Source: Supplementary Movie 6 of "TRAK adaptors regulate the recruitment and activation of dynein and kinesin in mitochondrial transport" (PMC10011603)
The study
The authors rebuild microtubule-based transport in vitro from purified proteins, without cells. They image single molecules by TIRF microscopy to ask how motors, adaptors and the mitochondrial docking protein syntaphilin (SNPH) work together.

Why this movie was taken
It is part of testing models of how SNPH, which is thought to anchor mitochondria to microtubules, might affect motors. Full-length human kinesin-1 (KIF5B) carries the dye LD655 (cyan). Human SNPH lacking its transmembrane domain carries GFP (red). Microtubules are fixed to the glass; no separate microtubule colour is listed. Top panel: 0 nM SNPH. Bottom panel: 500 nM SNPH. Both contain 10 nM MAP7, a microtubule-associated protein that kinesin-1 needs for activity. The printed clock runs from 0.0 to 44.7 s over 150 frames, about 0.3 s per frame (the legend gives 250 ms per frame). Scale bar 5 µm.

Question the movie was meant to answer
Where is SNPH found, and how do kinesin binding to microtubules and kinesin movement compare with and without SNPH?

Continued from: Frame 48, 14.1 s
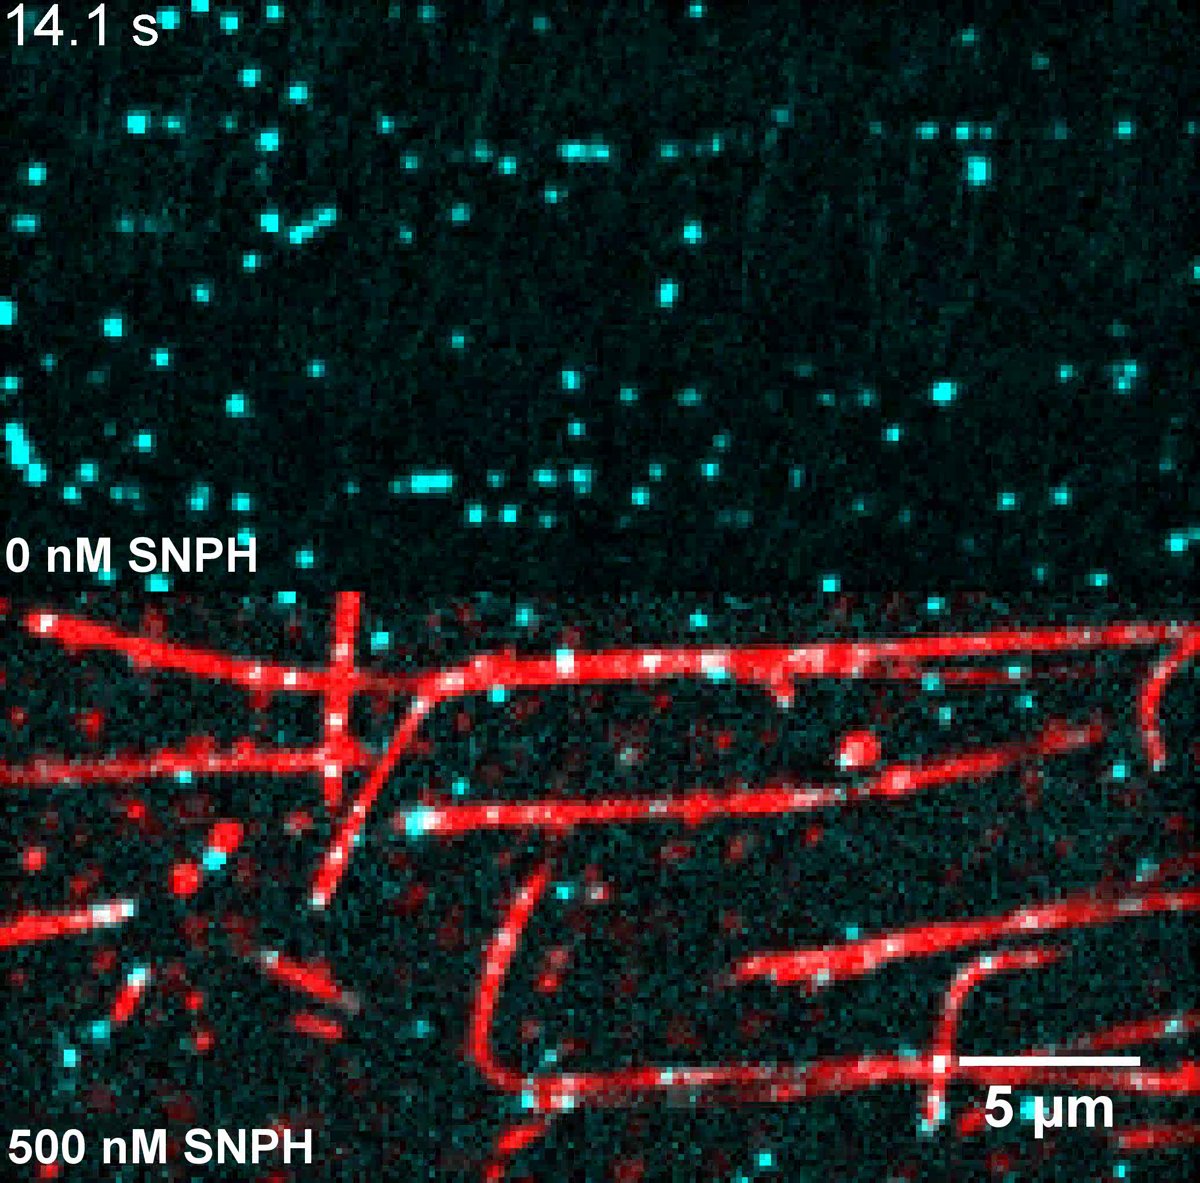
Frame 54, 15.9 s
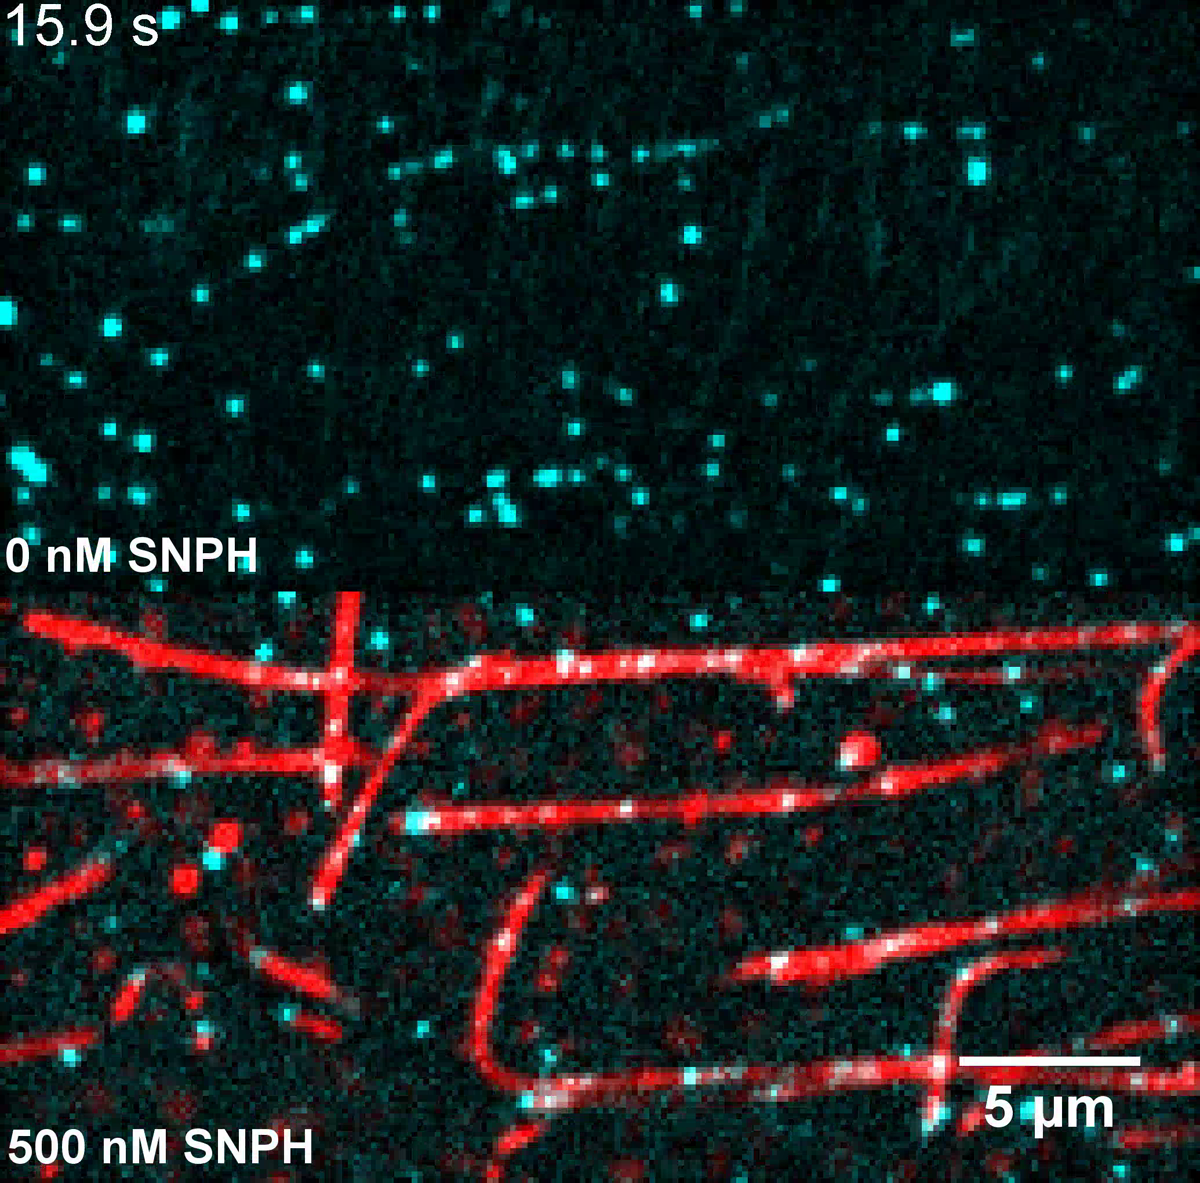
Kinesin-1 leaves the ends of two SNPH-coated microtubules almost at once. The upper-left filament's outer end and the lower-left filament's tip both hold bright kinesin at 14.4 s and have lost it by 14.7 s. At the first, SNPH stays in place, so detachment or bleaching fits. Motors on this filament have run inward, so the outer end is probably its minus end and this was a brief binding event without a run. The lower-left microtubule, however, pivots upward by 15.0 s, and faint kinesin signal lies just beyond its visible coat at 15.9 s. Its tip has probably lifted partly out of the TIRF field; possibly the motors had helped pin it to the glass. An SNPH-coated segment also reappears below it, as expected for another loose microtubule. The remaining coat is unchanged, and kinesin stays at the middle filament's end.

Without SNPH, the merged signal on the lower-middle row separates. One motor advances about 1.4 µm in 1.8 s, near 0.8 µm/s, back toward where the approaching motor had come from, while the other stays put. Head-on meeting on antiparallel microtubules, or a reversal, therefore fits better than a queue moving one way.

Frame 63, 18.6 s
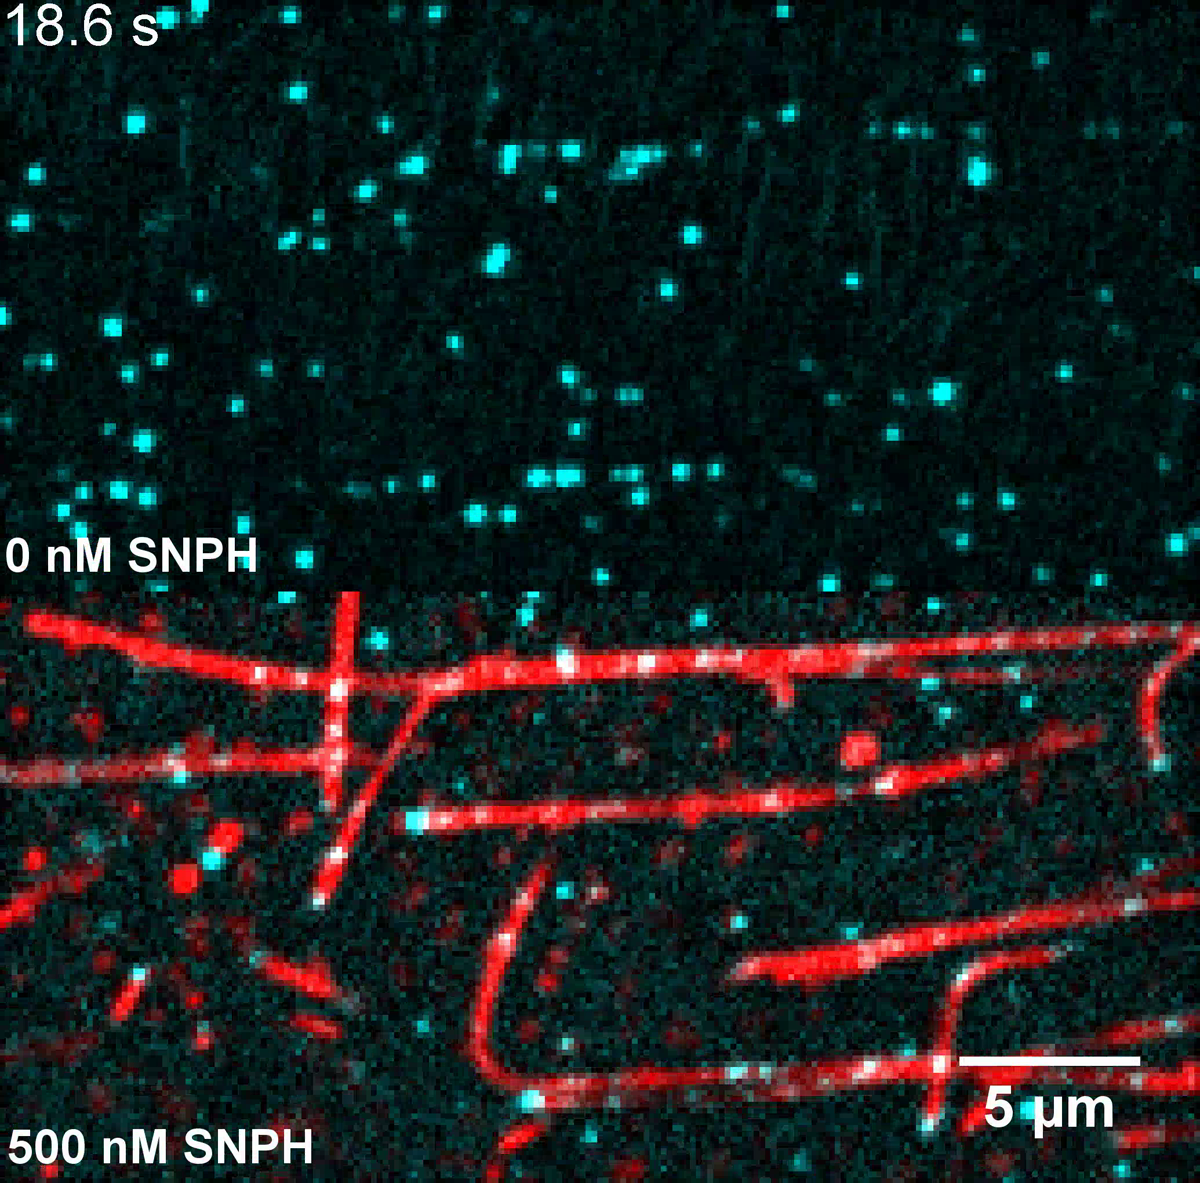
SNPH lets kinesin-1 land on the coated lattice, but not every landing becomes a run. A motor appears on the upper-left filament at 16.2 s, drifts no more than about 0.4 µm toward the outer end by 17.7 s, and is gone at 18.0 s while the SNPH remains. That fits a brief, nearly stalled encounter. Motors also pause on bare tracks, so SNPH is not necessarily the cause. At the L-shaped filament's bend, a motor walking along a second coated strand joins the kinesin already there by 16.5 s and the spot brightens and stays. That is expected if the second strand ends there with its plus end. Kinesin also returns to the curved far-right filament's tip. SNPH fades along two lower-left segments, probably because loose microtubules are lifting away again.

Without SNPH, the bright cluster at the far left disperses into a row of puncta by 17.4 s. Signal spans over 4 µm within 1.5 s, too fast for stepping alone. A loosely held microtubule carrying motors probably swung, perhaps alongside motors already nearby. Kinesin on the lower-middle row now spreads into separate motors, while the oblique-row cluster barely advances.

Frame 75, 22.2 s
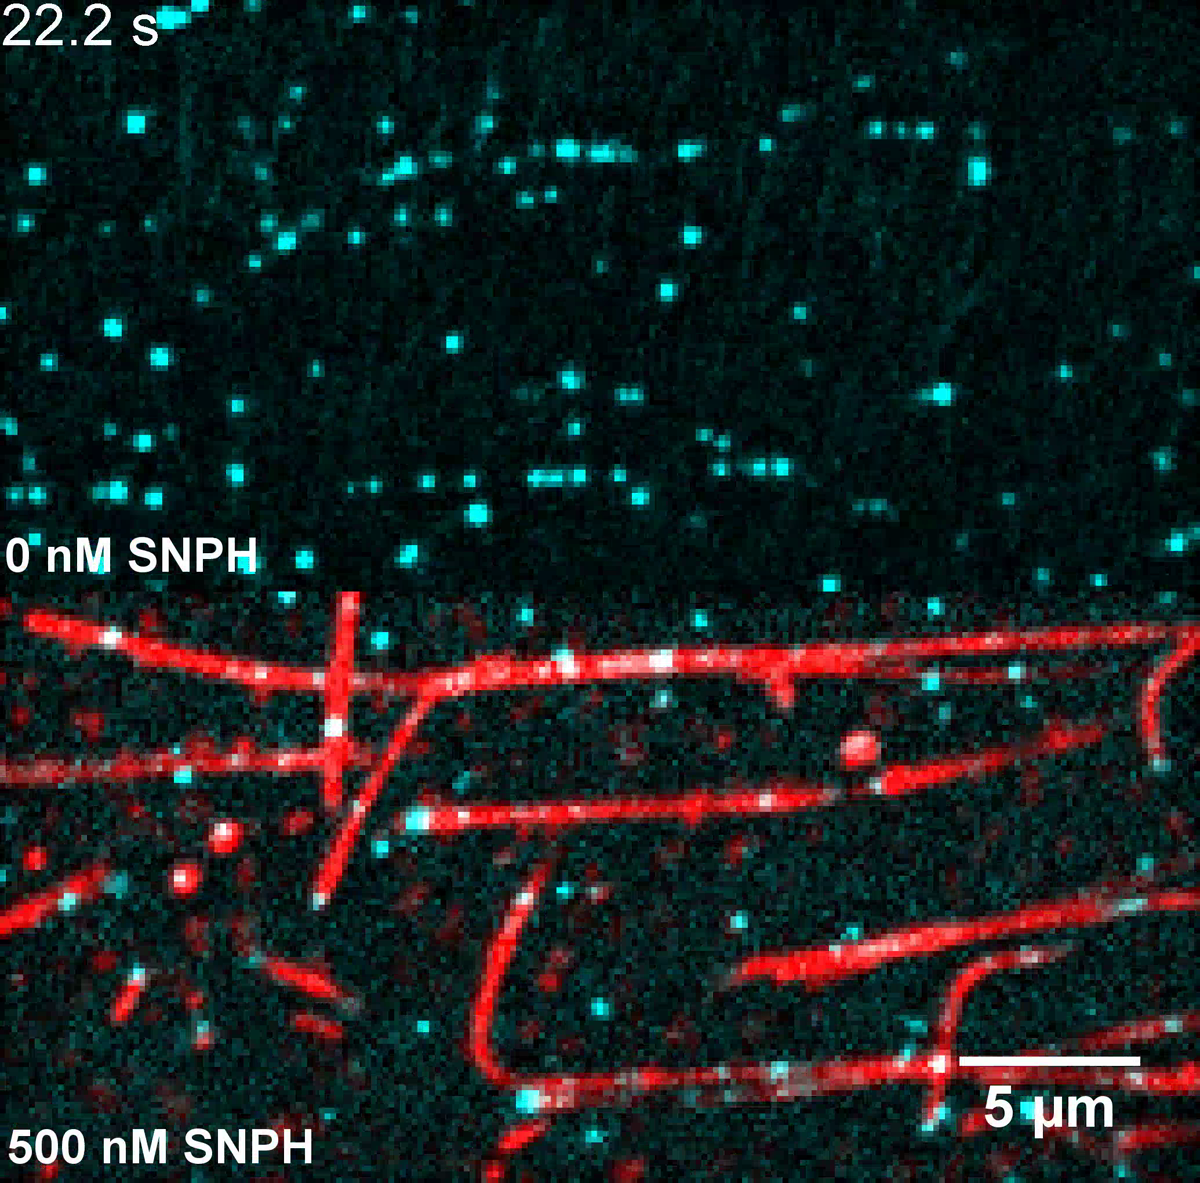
Kinesin-1 lands on SNPH-coated lattice and starts a run there. A motor appears near the upper-left filament's outer end by 20.4 s, moves little until 21.0 s, then heads inward at about 0.6-0.7 µm/s, with the SNPH beneath it unchanged. Earlier runs on this filament were also inward, so the outer end is probably its minus end. Elsewhere on the coat, a bright spot on the vertical filament creeps downward at only about 0.25 µm/s without stopping, several times slower than typical kinesin-1 stepping. Fast and slow motors therefore share the same kind of coated track. Kinesin stays at the middle filament's end. At 22.2 s kinesin also overlaps SNPH clusters away from the filaments, perhaps through direct binding or nonspecific sticking.

Without SNPH, a motor on the sloping row beside the upper row covers about 2.7 µm in 3.6 s, nearly stopping around 20.4-21.0 s, then resuming near 1 µm/s. Stop-and-go stepping therefore occurs in both conditions, though these single runs cannot establish whether SNPH changes average speed.

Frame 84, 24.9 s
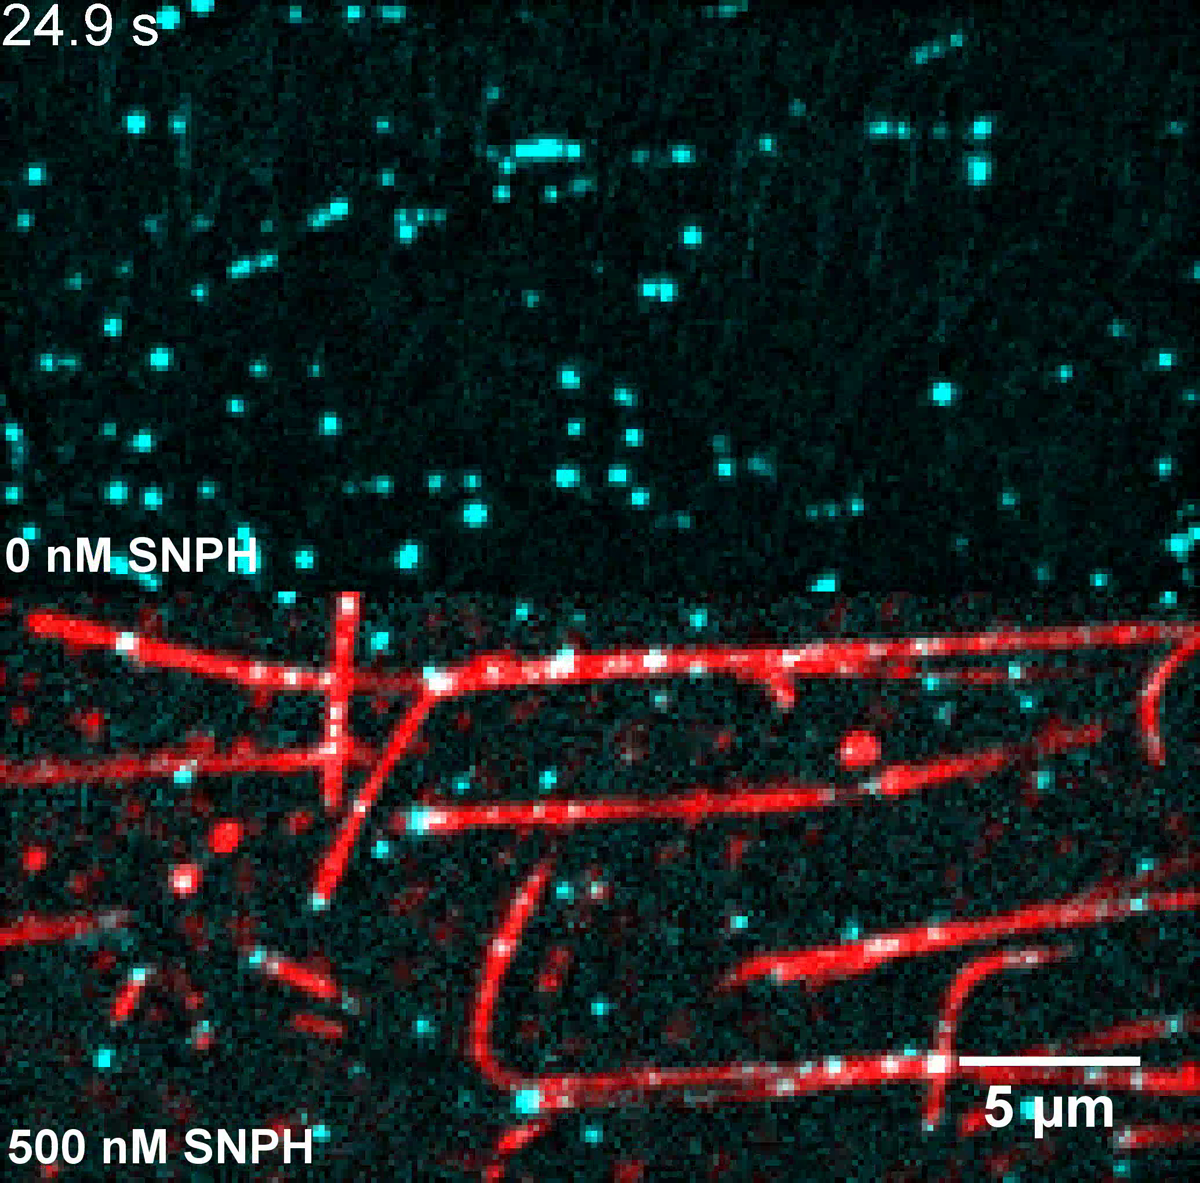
Kinesin-1 alternates between stepping and pausing on both SNPH-coated and bare lattice. On the upper-left filament, the motor that began running inward goes only about 0.4 µm further, then stands still from 22.8 to 24.9 s. SNPH is continuous beneath it, so it could be an obstacle, but the coat is just as continuous where the motor ran. On the vertical filament, the slow spot creeps on, and a second motor appears above it at 24.0 s, at the junction with the upper-left filament, and heads downward. A third signal appears near the lower crossing by 24.6 s. The puncta in a line are thus probably new arrivals; whether the second motor landed from solution or switched filaments is unclear. Kinesin also appears at the bent filament's corner, by an unclear route.

Without SNPH, a motor group on the oblique row covers about 2.2 µm at a steady 0.8 µm/s. The group ahead starts similarly fast but slows to roughly 0.3 µm/s after 23.1 s, so the gap narrows.

Kinesin leaves one off-filament SNPH cluster by 24.0 s but remains on its neighbour, so that overlap can be transient. The lower-left microtubule swings and dims again, consistent with loose attachment.

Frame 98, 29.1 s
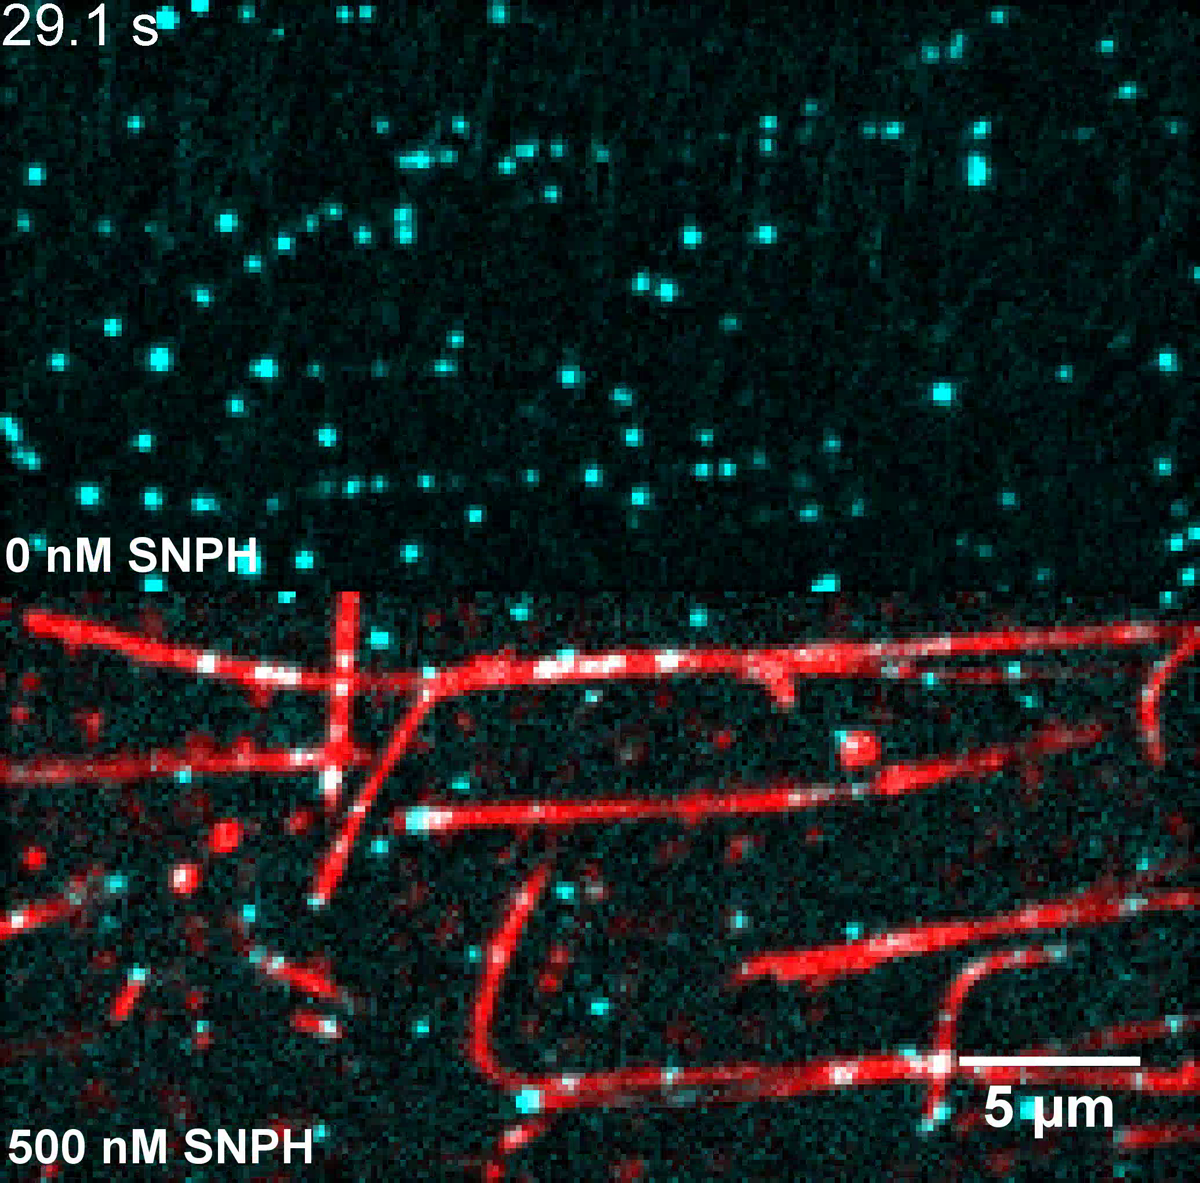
Kinesin-1 restarts after a pause on the SNPH-coated lattice, so whatever stopped it was not a permanent block. On the upper-left filament, the motor that stood still until 24.9 s continues inward about 2.3 µm by 29.1 s, averaging 0.5-0.6 µm/s under an unchanged SNPH coat. On the vertical filament, the motor that appeared at 24.0 s walks down at about 0.55 µm/s and catches the slower kinesin near the crossing by 26.4-26.7 s, where they form one bright spot. That spot then continues at only about 0.35 µm/s, about 0.6 µm past the crossing filament, toward the lower end. Slowing there could come from the crossing, the motor ahead or the coat. Kinesin also thins at the bent filament's corner, while the middle filament's end stays occupied.

Without SNPH, the upper-row crowd spreads out as its front advances roughly 3 µm, near 0.7 µm/s. The oblique-row groups resolve into spaced single puncta, again showing that queues there are temporary. These selected runs overlap in speed, but the coated tracks supply the slower ones here; landing rates still need counting per microtubule length.

